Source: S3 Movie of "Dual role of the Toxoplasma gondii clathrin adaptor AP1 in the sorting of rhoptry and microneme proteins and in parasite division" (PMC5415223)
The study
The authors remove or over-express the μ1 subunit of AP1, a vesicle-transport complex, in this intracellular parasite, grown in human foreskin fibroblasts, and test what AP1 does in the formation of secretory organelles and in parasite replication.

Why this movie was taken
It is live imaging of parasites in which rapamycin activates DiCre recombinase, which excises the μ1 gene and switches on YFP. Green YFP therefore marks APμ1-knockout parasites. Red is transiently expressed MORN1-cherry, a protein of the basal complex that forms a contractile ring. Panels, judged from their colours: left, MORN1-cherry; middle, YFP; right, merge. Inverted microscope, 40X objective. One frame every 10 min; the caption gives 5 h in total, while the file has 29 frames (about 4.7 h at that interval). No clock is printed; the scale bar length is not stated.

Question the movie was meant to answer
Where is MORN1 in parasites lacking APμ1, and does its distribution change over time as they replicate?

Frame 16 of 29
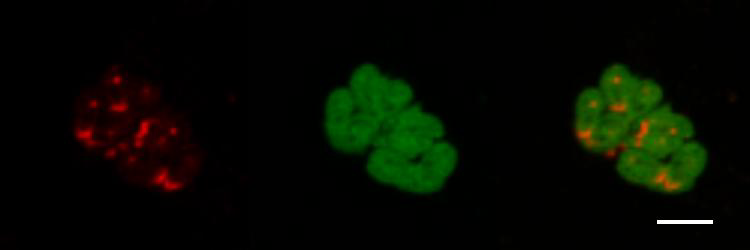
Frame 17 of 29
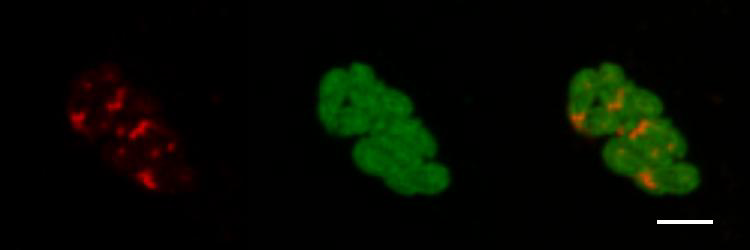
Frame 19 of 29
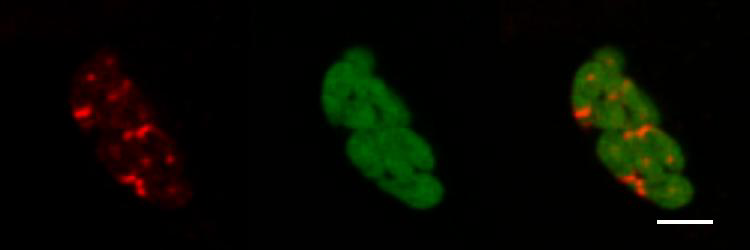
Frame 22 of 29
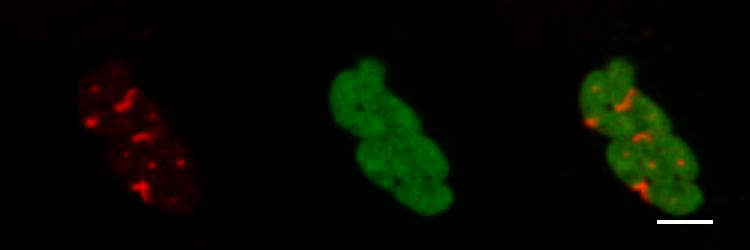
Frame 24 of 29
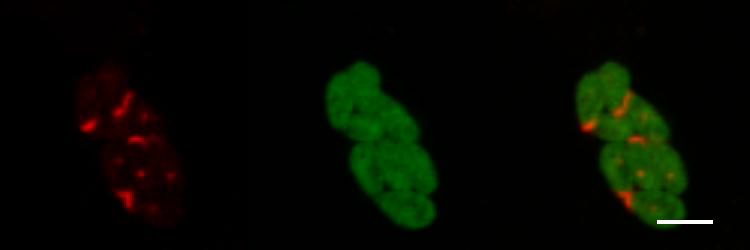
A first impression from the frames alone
Sister daughters stay joined at MORN1-rich bases for about two hours after emerging, and no pair parts. Seen: after the daughters spread at their apical ends, all four MORN1 assemblies stay where sisters meet. The apparent shrinkage of the left and middle assemblies reverses, so no steady closure is visible. Known: MORN1 belongs to the basal complex that closes the daughter's rear, and normal sisters can also stay connected and share cytoplasm inside a vacuole (PMC5477499). Inference: MORN1 may be recruited normally without AP1 while a later step, such as membrane delivery for the final cut, fails. Attachment alone does not show this.

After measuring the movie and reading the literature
Newborn Toxoplasma sisters stay together at their rears
In one vacuole of Toxoplasma lacking part of the AP1 transport complex, four of four pairs of new daughter cells stay together for about two hours at rear ends rich in the ring protein MORN1, but without a matched control this cannot be told from the normal, slow parting of sisters.

The test that would settle this cannot be run: there is no MORN1 film of parasites that keep μ1, followed over the same time after daughters emerge. What follows concerns one vacuole with four sister pairs.

Toxoplasma builds two daughters inside a mother. A MORN1 ring caps each daughter's growing rear and later narrows to a small cap. The question is whether sisters lacking μ1 fail to part.

Seen: in four of four pairs, MORN1 stays where the sisters' rears meet from frame 16 to 29, about 130 min. When each assembly is fitted as two caps, the caps move apart in none of the four. The persistence is therefore real.

The statement that closure is not visible is only half right. Two of four assemblies, left and lower, shorten at every threshold; middle rebounds, and upper has no dependable trend. Shortening need not be closure, because in the lower pair the two fitted caps also come closer. Late assemblies cover 1.3 to 2.3 times the area of a single mature cap in the mothers, so much of their size could be two caps side by side.

Untested: whether the sisters are physically joined. YFP shows no gap even between non-sisters after frame 16.

Duration does not reveal a defect. Normal daughters mature for about two hours after emergence while held by a narrow bridge (PMC4134349), and wild-type parasites share cytoplasm through their rears (PMC5477499; PMC9103881). The movie ends at about that age. Two lowest mothers, also YFP-positive, do draw apart, from 12-14 px to 18-24 px, but they may not be sisters and may have been born with AP1 still present.

Evidence for an AP1 effect lies elsewhere in the paper: separate caps in control against joined bases in knockout (Fig 8G), widened bases (Fig 9), unfinished pellicle (S10) and a tethered cluster at egress (S4). In S4 other YFP-positive parasites do separate, so a failure would not be universal. The text already says knockout parasites remain connected by MORN1-positive bases and cites this movie; it proposes vesicle delivery and says this was not directly demonstrated (model in Fig 11).

The finding is thus in the source paper. I put about 55% on ordinary late maturation being sufficient for these frames and 35% on a visible AP1 effect. What is added is small: lengths and cap separations for four pairs, and the comparison with published normal timing.

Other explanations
1. AP1 loss delays or blocks the last segregation step after normal ring assembly (the paper's and first reader's reading): about 35%. For: Fig 8G/H, Fig 9, S10 image f; tethered cluster in S4; egress reduced from roughly 94% to 73% of vacuoles, read by eye from Fig 5E, though the paper also offers no direct link from egress to this step. Against: no matched control; the authors write that vesicle delivery was not directly demonstrated. The four YFP-positive mothers start with discrete caps; the two lowest are 12-14 px apart in frames 1-4, 8 in frame 5, 24 in frame 8 and 18-21.5 in frames 9-13. Whether they are sisters is unknown, and leftover AP1 at their birth could explain it.

2. Primary failure of ring constriction, as in MyoJ loss: about 5%. For: upper and middle stay long. Against: two of four shorten; two side-by-side caps fit the long shapes; MyoJ-KO parasites lose connection.

3. Imaging or handling dominates (single plane, tilt, blur, MORN1-cherry over-expression, phototoxic slowing): about 5% as the main cause of persistence, more likely as a cause of the length swings. For: middle and upper lengths jump between frames and with threshold. Against: all four assemblies keep position through 14 frames.

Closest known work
PMC5415223 (source, opened): the same movie, observation and proposed membrane-delivery reading. Left as new: only the measured lengths and cap separations.
PMC4134349 (opened, passages): nearest on timing; normal daughters mature about 2 h after emergence joined by a narrow bridge. Differs: GAP40, normal cells.
PMC5477499 (opened, passages): wild-type parasites share cytoplasm through their rears; MORN1 ring contracts to a cap. No AP1.
PMC9103881 (opened, passages): review describing 'mature but conjoined parasites before abscission'.
PMC2622761 (opened, passages): Rab11A disruption leaves daughters fused along their sides; different gene and site.
PMC11377541 (opened, passages): DCS1 loss impairs pellicle maturation at the scission plane with basal constriction unchanged; cites AP1 over-expression as preventing proper pellicle formation.
PMC2816694 (opened, passages): MORN1 cap constricts to a cone; MORN1 loss impairs daughter separation.
PMC2924399: search result only. PMC2211554: tried, not available.

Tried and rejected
A fixed red threshold was replaced by thresholds at 30-60% of local peak, since brightness varies between frames. YFP component counts cannot test sister separation after frame 16, though they do find four cells in frame 1. Neighbouring mother caps that merged at threshold (22-29 px) were excluded; 21 isolated-cap measurements were kept. My first reading of shortening as ring closure was weakened by the two-cap fits and is withdrawn as a finding. S4 was considered as a replicate and rejected: no MORN1 and cell ends not identifiable. Scale bar is 56 px, length unstated, so no micrometres.

